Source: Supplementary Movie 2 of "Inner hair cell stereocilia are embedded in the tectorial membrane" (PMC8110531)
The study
The authors use reflected light and fluorescence confocal microscopy in excised guinea pig temporal bones, with the cochlea kept in oxygenated medium, to examine how the tectorial membrane (TM) relates to the hair cells of the organ of Corti and their stereocilia, and what part calcium plays.

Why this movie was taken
It tests calcium removal. EGTA (100 µM), a calcium chelator, is injected by gentle pressure through a thin glass electrode passed through the intact Reissner's membrane. Injections are combined with acoustic overstimulation through a speaker in the ear canal. The single grey-scale panel is unstained reflected green laser light from the apical cochlea, seen in cross-section. The reticular lamina (RL), the surface of the organ of Corti facing the TM, reflects more brightly than the TM. The meaning of the blue areas is not stated. The first 2 s of the movie precede EGTA; real frame interval and scale are not given. Text captions appear in some frames.

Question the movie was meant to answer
Does removing calcium affect the TM and its relation to the RL, at rest and under loud sound?

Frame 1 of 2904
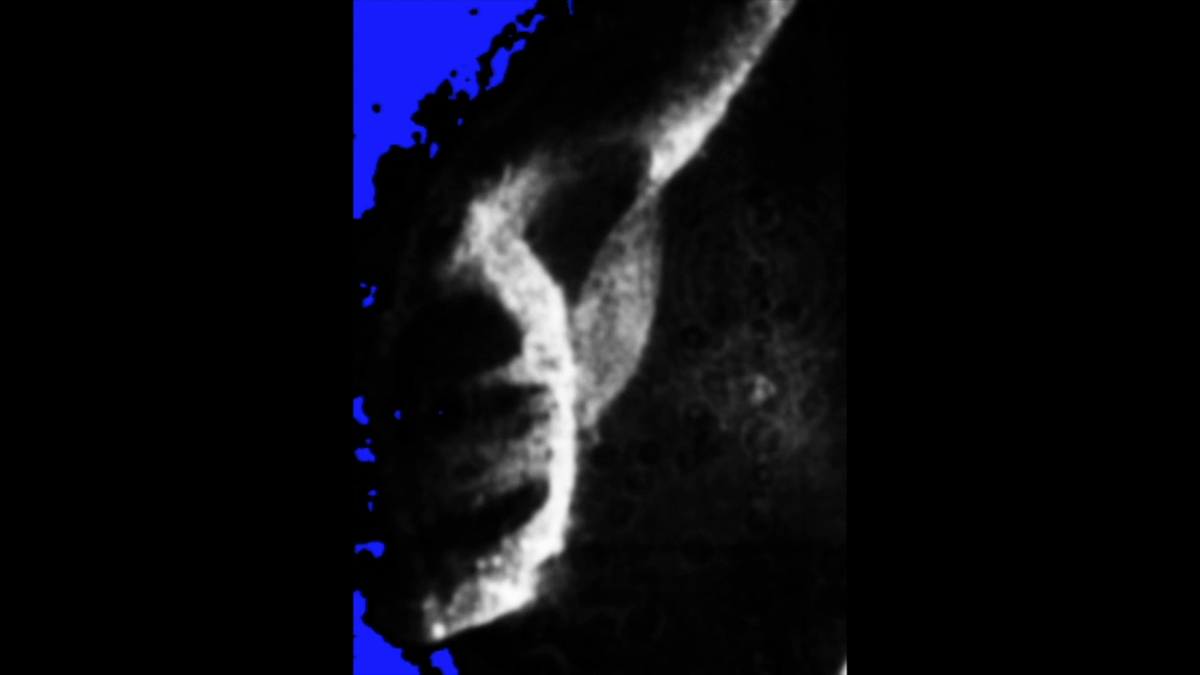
The organ of Corti turns sound into hair cell signals, and here it is at rest before EGTA, with its tectorial membrane (TM) in place. The TM is an acellular gel of collagen and glycoproteins such as the tectorins. It narrows where it joins the bright spiral limbus, spans the dark inner sulcus, and then lies along the strongly reflecting reticular lamina (RL), the sheet of hair cell and supporting cell apices. Normally, sound makes the TM and RL shear against each other, deflecting the stereocilia between them and opening their transduction channels. The tallest outer hair cell stereocilia insert into the TM.

Calcium matters at several points: it stiffens the cadherin tip links that gate the channels, it carries part of the transduction current and tunes channel adaptation, and other work suggests that the TM stores it above the low level in endolymph. Chelation could therefore affect the gel, the stereocilia or their coupling, and loud sound would load all three.

At this baseline the TM has a plump, even body tapering to a thin outer edge, and it meets the RL with no resolvable gap over the probable outer hair cell region. The stereocilia are not resolved, so this shows close apposition, not proof of attachment.

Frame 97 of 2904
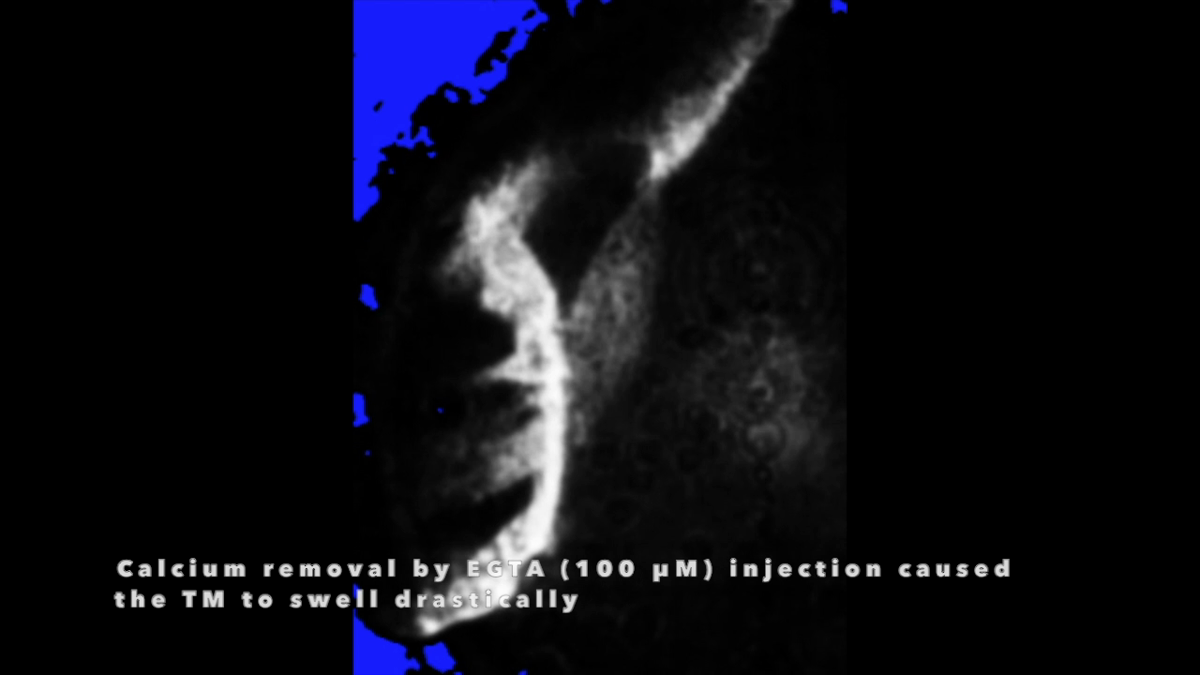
The TM holds steady through the control period, then loses density once EGTA has been added: within a few frames its body drops to roughly half its former reflectivity and turns patchy, with loose strands, while the RL stays bright. Its outer margin is now hard to tell from endolymph. This fits a gel taking up water and diluting its reflecting collagen and glycoproteins. Probably calcium normally screens and bridges the TM's negatively charged chains, so that chelation lets them repel and draws in ions and water.

The caption says the TM swelled drastically, but its outline here is no wider than before, so the fading is the stronger evidence so far. The RL shifts away from scala media, most of all at its outer part, and the TM's endolymph-facing edge moves a little the same way, as pressure from the injection would produce. A faint gap with fine bridging material now shows along the TM's inner part, though contact is hard to judge in so dim a gel. The limbus dims by about a fifth, so a small shift in focal plane may contribute, but not enough to explain the TM's loss. Fading and shift both build over successive frames, so a single cut between recordings does not explain them; their real rate is unknown because the frame interval is not given.

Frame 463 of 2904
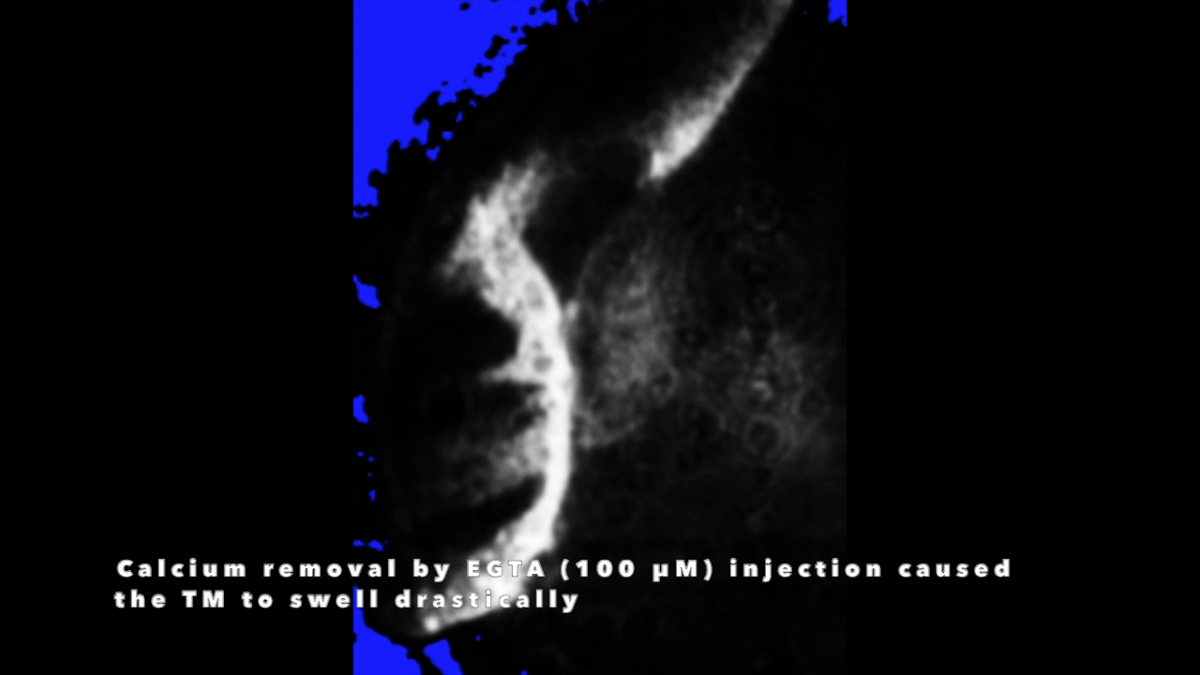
The TM now swells outright: it rounds from a tapering wedge into a broad, bulging body, mostly early in the interval, then largely holds its shape. This resolves the earlier doubt about the caption's swelling claim. As its body broadens, its reflecting network stays dim and patchy while the limbus and RL remain bright, so dilution of the gel is more likely than focus drift alone. The plateau suggests that osmotic pressure from the unscreened fixed charge has come into balance with the elastic pull of the fibre network. The TM mainly thickens rather than lengthening, probably because its radial collagen fibres resist stretch better than the matrix between them.

The RL keeps its form, so the gel appears far more sensitive than the cells. A small bright structure now stands on the RL near the TM's inner edge, possibly inner hair cell stereocilia or a remnant of Hensen's stripe. The TM's curved outer rim still reaches the RL, so swelling has not clearly detached it there.

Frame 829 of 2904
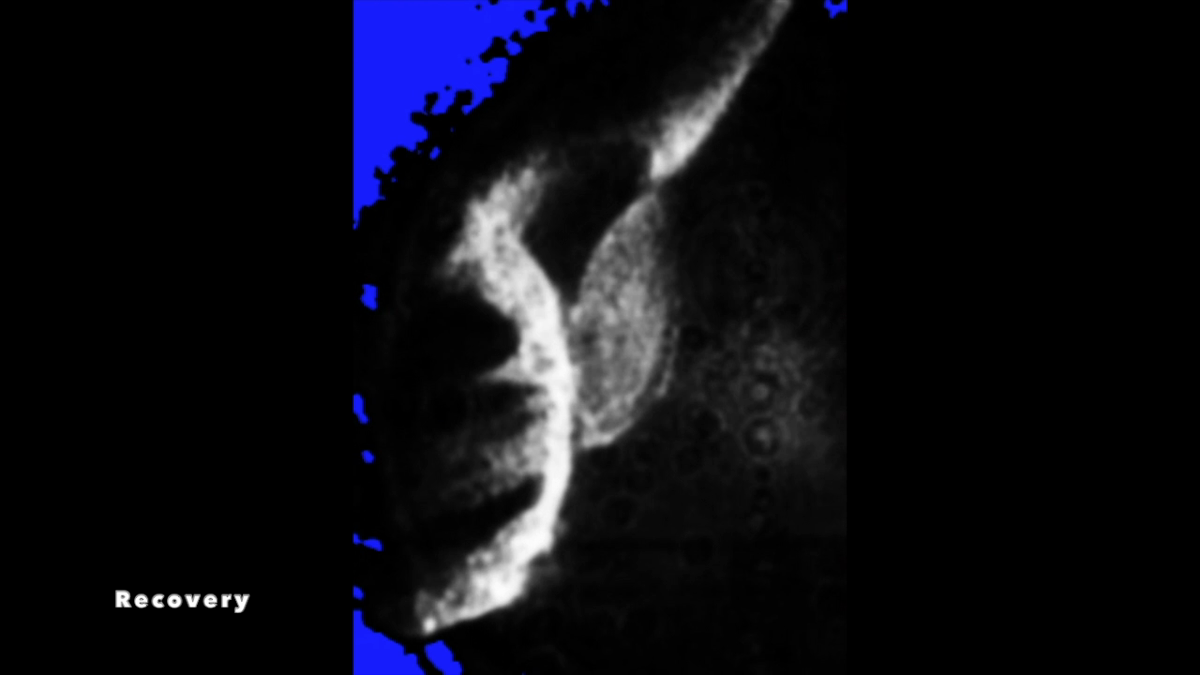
The TM is regaining its density: under the caption "Recovery", its body brightens from a dim, patchy haze into an even, finely textured gel with a crisp outline and a visible neck at the limbus. Most of this returns gradually in the first half of the interval, then levels off. The collagen and glycoprotein network therefore was probably loosened rather than destroyed. As the EGTA spreads and is diluted, calcium may return from endolymph or other stores, screen the fixed charge again and let water leave; the movie does not show the calcium itself.

Recovery looks incomplete. The TM barely narrows, its outer end stays blunt instead of tapering thinly, and a faint second line along its endolymph-facing surface may be a loosened layer. Some refocusing could add to the sharpness, but the RL hardly changes. The small structure on the RL now touches the TM's underside, so the two surfaces sit closer there, though stereociliary attachment remains unresolved.

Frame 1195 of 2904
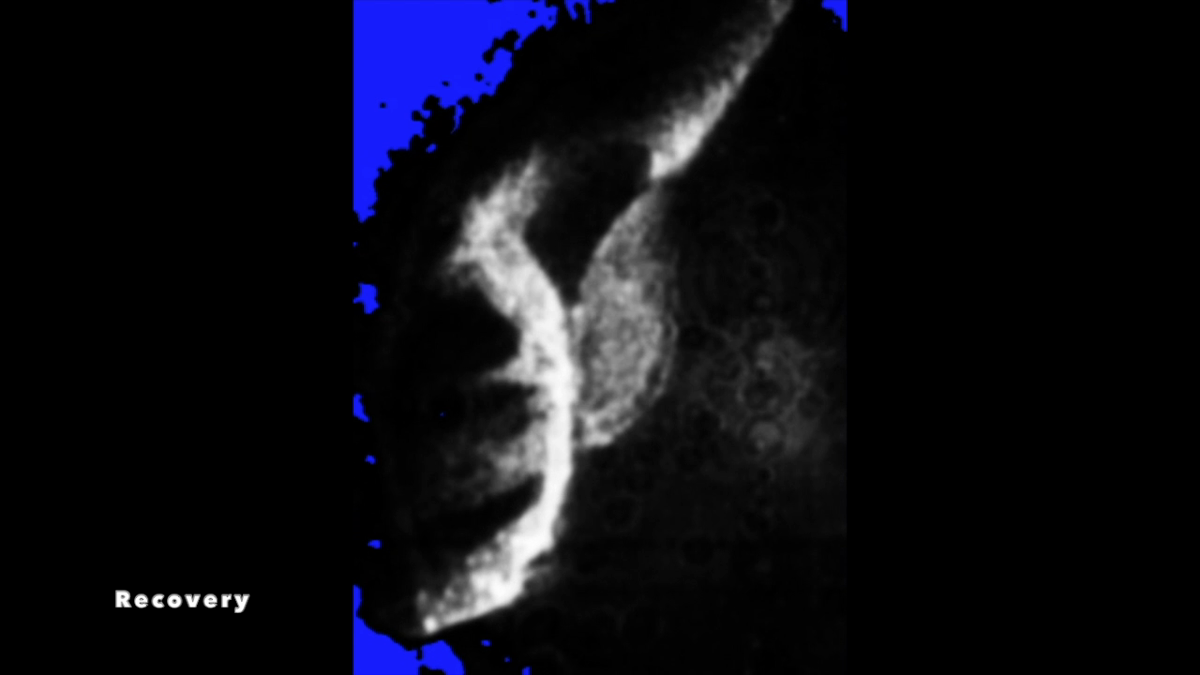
The TM has settled into a stable, partly recovered state: its body keeps the same rounded breadth and roughly the same density, without narrowing further toward its original wedge. The gel therefore seems to have reached a new balance between swelling pressure and fibre tension. Either some EGTA still holds calcium below normal, or swelling has rearranged cross-links that cannot simply re-form; the movie cannot separate these.

The one gradual change lies along the endolymph-facing surface, where the faint second contour becomes easier to follow toward the limbus and the gel's edge beside it softens. This could be a superficial fibrous layer, such as the covernet, lifting from the core, although coherent laser light can also produce such parallel fringes.

The RL and limbus stay steady, and the small structure on the RL still meets the TM's underside. No renewed gap opens, so the two surfaces remain closely apposed, although this does not show that the stereocilia are coupled.

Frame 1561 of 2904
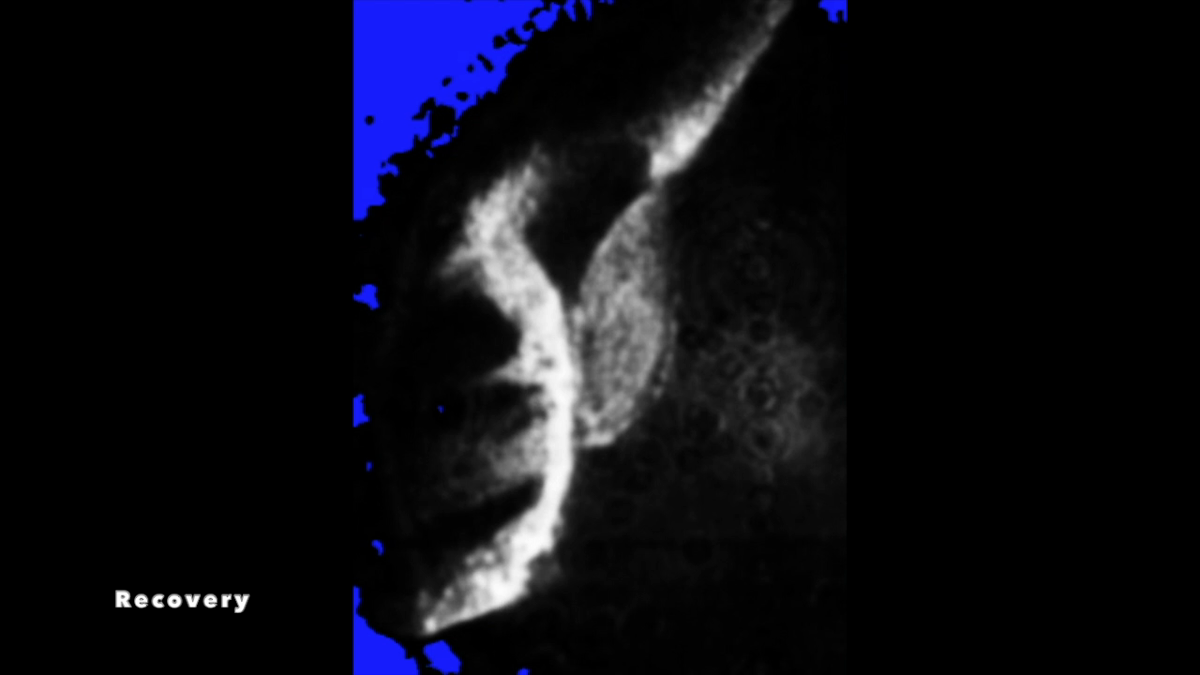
The TM stays in its partly recovered state, and nothing clearly changes beyond the flicker between neighbouring frames. Its body keeps the same rounded breadth, blunt outer end and density, so the gel is neither still shedding water at a visible rate nor relapsing. This long plateau favours a real new balance over a slow recovery still under way, perhaps because some cross-links re-formed while the network was expanded. Persisting low calcium remains possible.

The second contour on the endolymph-facing side varies in clarity and is now a broken, dotted line that has moved no further from the core. That weakens my earlier suggestion of a layer progressively lifting; a loose surface layer or an interference fringe would fit equally well.

The RL and limbus hold their shape, and the small structure on the RL still meets the TM's underside, so close apposition persists without further loading becoming evident. Whether the stereocilia are coupled remains unresolved.

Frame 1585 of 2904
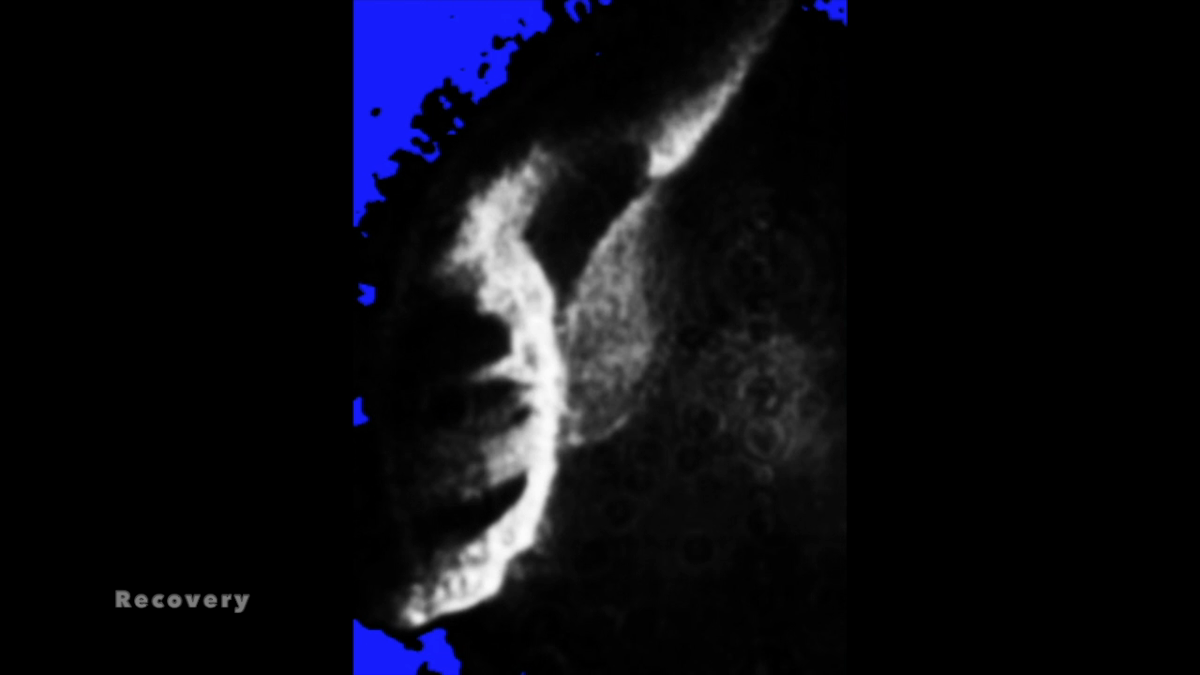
The long plateau ends: the organ of Corti moves away from scala media, toward the basilar membrane side, while the TM loses density again. Both changes begin late in the interval and are still building. The TM swings with the RL about its nearly stationary neck at the limbus, and its outer rim still reaches the RL, so the two surfaces travel together. That favours continued mechanical linkage through stereocilia or fine strands, although drag from fluid in the narrow space could also carry a soft gel along.

A pressure rise in scala media, perhaps from another injection, would push the partition this way, and fresh EGTA could again dilute the TM's network. The "Recovery" caption is fading, but no new treatment is announced. The TM dims most toward its outer end without clear further widening, while the RL brightens and cell outlines beyond the outer hair cell region change. The optical section has therefore probably shifted too, and renewed swelling is not yet established.

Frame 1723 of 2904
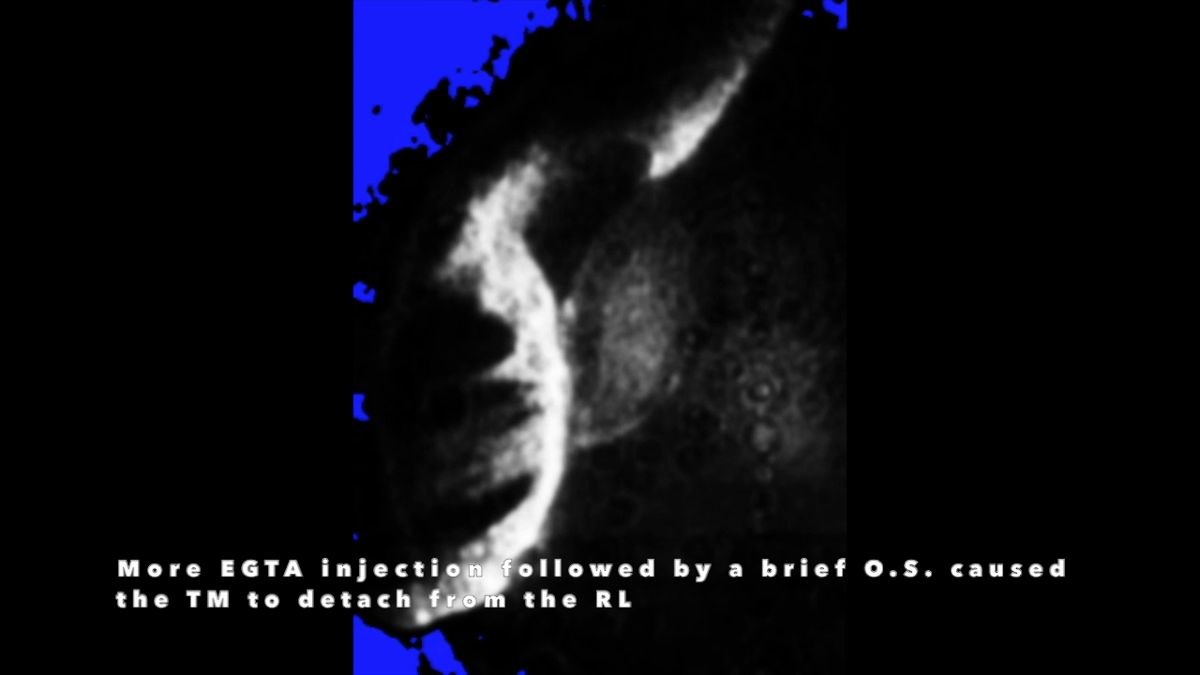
The TM swells a second time, which settles the doubt left in my last note: its body broadens into scala media and dims sharply early in the interval, then changes only slowly. The caption confirms more EGTA. The gel now has a denser core inside a pale margin, and its neck at the limbus fades almost from view. Chelation probably loosens the cross-links near the surfaces most, letting water dilute the fibres there, while a tighter central network holds out. A gel that softened and swelled once and can do so again is consistent with calcium still restraining it after the partial recovery.

The caption attributes TM detachment to brief loud sound, but separation is not clear yet. The dark band beside the RL lies mostly within the TM's faint outline, so it is probably dilute gel rather than open fluid, and the outer rim still reaches the RL. The RL creeps back toward scala media but is pushed away again in two further brief steps, each followed by another creep back, probably repeated injection pulses. These later pulses do not dim the core further, so the gel may already be near its swelling limit.

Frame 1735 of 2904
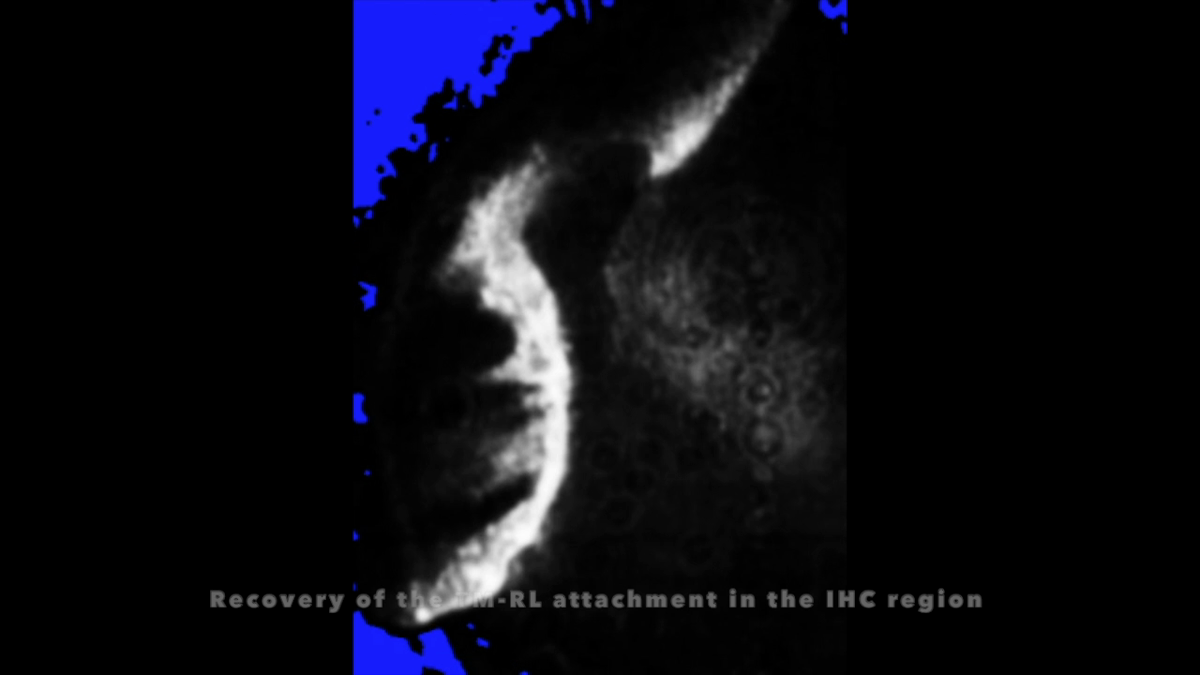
The TM now detaches from the RL: loud sound pulls apart a coupling that EGTA had loosened but not broken. While the sound is on, the RL's outer part turns comb-like because the tissue vibrates as the laser scans it line by line. The TM is already displaced far into scala media in the first vibrating frames. When the vibration stops, the RL regains its former shape, but a wide dark gap remains. The TM stays tethered by its faint edge at the limbus and has swung partly back, with its outer extent lost in background reflection.

Probably chelation weakened the TM's surface matrix and its links to the outer hair cell stereocilia, so cyclic shear could break them. Earlier loading by injection pressure may have contributed.

The small structure on the RL has gone. This makes a TM-associated remnant of Hensen's stripe likelier than inner hair cell stereocilia, though stereocilia could have bent or left focus. Fine spikes on the bared RL may be stereocilia. The incoming caption announces reattachment in the inner hair cell region, but none is visible yet.

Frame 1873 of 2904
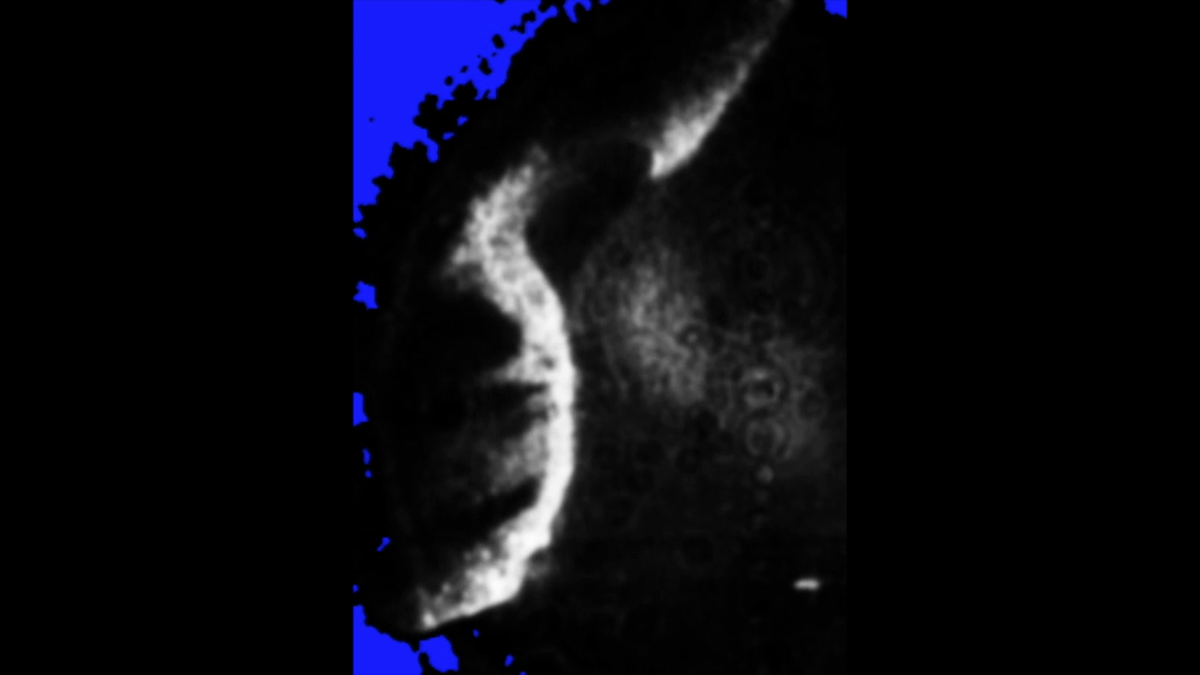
The TM swings back and regains apparent contact with the RL only in the inner hair cell region. Its core returns quickly at first, then slows. Its thin faint edge, which had stood well off the RL, now curves from the limbus down to meet it. The RL shifts only slightly toward the TM, so most of the closure is the TM's own. The quick early phase fits elastic recoil about the surviving limbal attachment, and the slower approach fits a soft gel creeping through viscous fluid; continued swelling of its pale margin could also help fill the gap.

The contact is with this dilute margin, since the dense core stays well away. The caption calls it reattachment, but touching does not show that links have re-formed.

Over the outer hair cells the gap stays open, and fine spikes, possibly stereocilia, still project from the bare RL. Those cells have therefore probably not regained their direct drive from the TM.

